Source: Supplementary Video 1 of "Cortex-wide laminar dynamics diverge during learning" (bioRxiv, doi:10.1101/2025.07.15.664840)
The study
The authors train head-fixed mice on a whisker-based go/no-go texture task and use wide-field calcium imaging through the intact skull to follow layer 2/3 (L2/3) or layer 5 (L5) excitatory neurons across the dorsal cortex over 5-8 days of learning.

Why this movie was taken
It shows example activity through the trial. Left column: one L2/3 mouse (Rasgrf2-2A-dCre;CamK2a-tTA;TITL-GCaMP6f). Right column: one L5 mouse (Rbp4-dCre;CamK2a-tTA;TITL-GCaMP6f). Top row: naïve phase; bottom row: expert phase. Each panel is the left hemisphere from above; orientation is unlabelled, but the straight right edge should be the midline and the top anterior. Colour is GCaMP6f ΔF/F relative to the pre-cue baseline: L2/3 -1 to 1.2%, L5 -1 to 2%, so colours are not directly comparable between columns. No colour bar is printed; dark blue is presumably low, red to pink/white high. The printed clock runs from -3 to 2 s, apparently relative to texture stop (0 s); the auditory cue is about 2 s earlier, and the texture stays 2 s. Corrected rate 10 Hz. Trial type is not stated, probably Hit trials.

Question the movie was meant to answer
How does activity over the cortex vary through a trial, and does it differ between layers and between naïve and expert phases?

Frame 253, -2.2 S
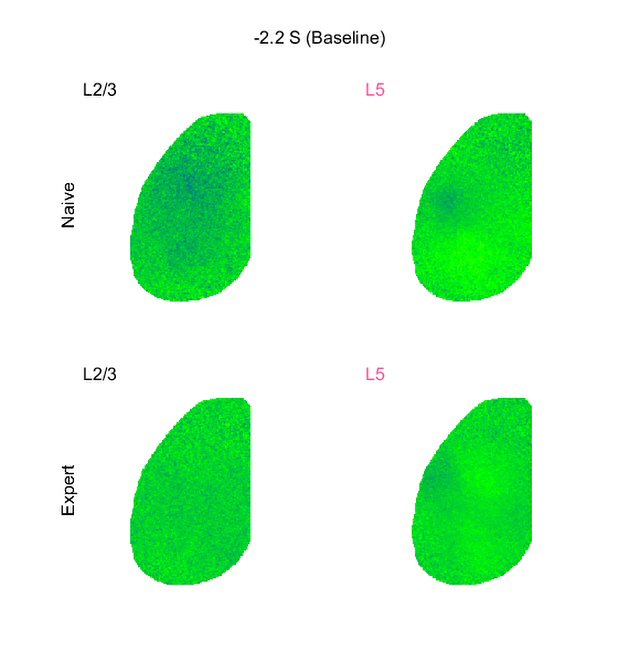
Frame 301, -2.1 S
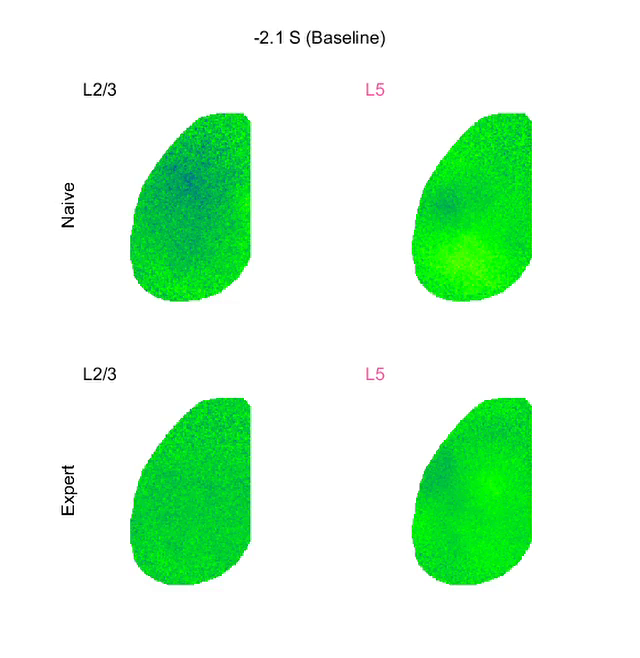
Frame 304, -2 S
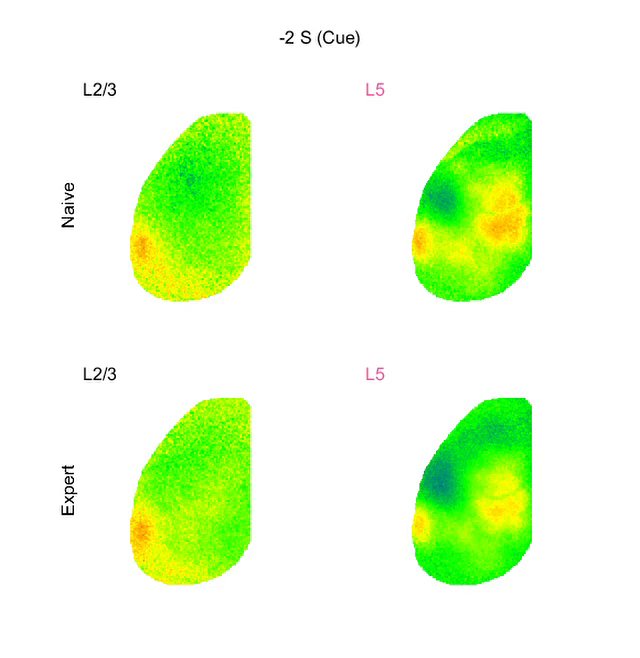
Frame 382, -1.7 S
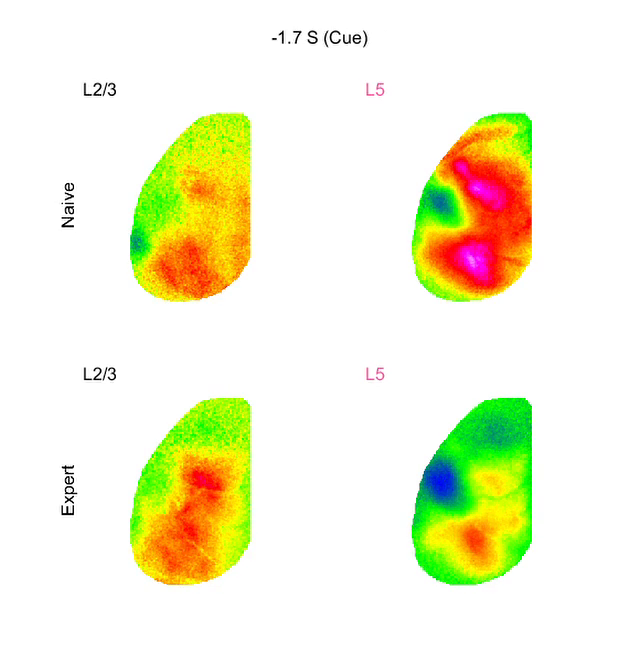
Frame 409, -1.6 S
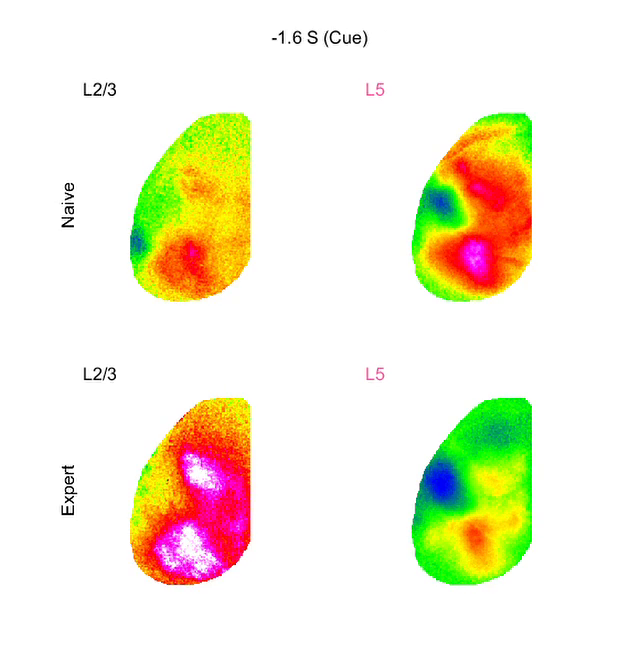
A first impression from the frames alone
Cue response changes in opposite directions between phases: weaker in L5, stronger in L2/3. Seen: naïve L5 surges over central, posterior and anterolateral cortex at -1.9 to -1.6 s, while expert L5 stays modest. Expert L2/3 shows the reverse, with a central focus by -1.7 s and a broad surge from -1.6 s that naïve L2/3 lacks. Scale differences between layers cannot explain it, because each comparison is within one layer. Inference: learning could restrain L5 output to a non-informative cue while strengthening cortico-cortical signalling. Changed movement or arousal, or differences between the two mice, could also explain it.

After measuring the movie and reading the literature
Deep-layer drop published; upper-layer surge follows a splice
After training, the example deep-layer mouse responds less to the start cue, as the paper reports for its group, but the apparent opposite surge in the upper-layer mouse starts exactly where its panel appears to switch to a different averaged recording, so the movie does not show opposite changes.

First, what could not be tested: the movie shows one mouse per layer, the raw data are unavailable, and movement could not be regressed out. Cause and mechanism are therefore open.

Layer 5. After the cue, the naive map lights up over visual, central and medial cortex, while the expert map stays low: 0.71 against 0.28% ΔF/F, lower in 6 of 6 sampled regions. The learning-map movie shows L5 strongly negative at the same moment. This is a headline of the paper. In its group plot the expert mean is lower in about 23 of 25 areas, by my reading; hindlimb and trunk are exceptions. Trained mice also move less at the cue, and the authors link the suppression to quiescence, so movement may contribute.

Layer 2/3. The expert panel does show a surge, but it arrives in one step between frames 406 and 409, from 0.19 to 0.62%. I therefore asked whether the frames belong together. Frames of one trial average are divided by the same baseline and so share faint pixel noise. In the other three panels none of 84 adjacent steps loses that shared noise. In the expert L2/3 panel 3 of 28 do, leaving four nearly unrelated blocks: baseline, -2 to -1.7 s, -1.6 to -0.8 s, and -0.7 s onward. One break is the surge; another is where vessel-like texture suddenly appears. Noise amplitude also jumps at the surge, in this panel only.

The figures agree. In Fig. 2a the expert L2/3 cue map resembles the naive one, and its pre-period map does not match the movie at that time. Group L2/3 cue responses mostly overlap between phases, and two areas fall in both layers. Earlier L2/3 work from the lead author found reduced cue activity in association areas.

Evidence on the other side: before the break, expert L2/3 is already higher in central (0.27 vs 0.13%) and RL/BC cortex (0.27 vs 0.06%), and in the learning-map movie the central L2/3 area rises from about -1.6 s. A local increase is not excluded, but it rests on four time points in one mouse.

The L2/3 baseline colours fit the L5 range, so part of the apparent onset at -2 s is probably a change of scale (inference).

Conclusion: the L5 decrease is seen and published. The broad opposite L2/3 increase is not supported; it begins at a break in the panel. Which recordings were joined is unknown. The practical outcome is a caution against reading time courses from that panel.

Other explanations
A. True broad L2/3 cue surge opposite to L5: against, a neural event should not erase pixel noise shared by earlier and later frames; group L2/3 cue responses mostly overlap between phases, and RD and M2 fall significantly. About 4%. A local central or RL/BC rise is not excluded.
B. Colour rescaling alone at -1.6 s: against, residual correlation should survive a rescale and the map pattern changes. It may contribute (noise SD x1.6). About 5% as sole cause of the step.
C. Sudden movement or haemodynamic change: would add signal but not erase shared noise, nor step in one frame of a trial average. About 2%.
D. For the L5 fall, less movement at the cue in experts: movement probability falls in both lines (about 0.35 to 0.22 in L5, 0.31 to 0.17 in L2/3, read by eye from Fig. 1h). The deciding test, movement-regressed cue responses, cannot be run on the movie and I did not find it in the paper. About 40% as a substantial contributor (judgement).
E. Difference between the two mice: cannot be tested in the movie; the L5 group result argues against it for L5.

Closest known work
Source preprint 10.1101/2025.07.15.664840 (opened): same movie, same L5 cue suppression; differs by reporting little L2/3 cue change, with small local decreases. Nearest independent paper opened: PMC7142160, Gilad and Helmchen 2020 (passages): same task, L2/3 wide-field; PM and RD fall in the cue period, RL rises just before touch, cue movement falls, A1 variable. It has no L5, and its cue-period direction in association cortex is opposite to the claimed L2/3 surge. PMC9991922, Musall et al. 2023 (passages opened): pyramidal-type differences across cortex; no naive/expert cue comparison in the passages seen. PMC7001879 (abstract opening only): L2/3 and L5 dendrites in barrel cortex in learning. Left as new: no biology; only the detection that one movie panel is discontinuous.

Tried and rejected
Colour rescaling as the only cause of the L2/3 jump (noise identity and pattern change too). Naive frames reused in the expert L2/3 panel: smooth maps become alike at -1.15 to -0.9 s (r 0.95-0.97), but the naive-expert residual correlation rises only gradually to about 0.2-0.25 there, less than the L5 pair (about 0.4), so no evidence of reuse. A coarser residual filter was confounded by vessels and areas, so a finer one was used. The first colour calibration gave clearly negative L2/3 baselines; the revised one shows the probable range mismatch. Frames from -2.7 to -2.5 s (127, 154, 178) were excluded from the splice test because they look like the normalisation frames and lose shared noise in all four panels. Residuals also decay gradually with lag in the controls (L5 expert baseline to last block 0.12), so the test rests on abrupt adjacent drops, not on low values at long lag.

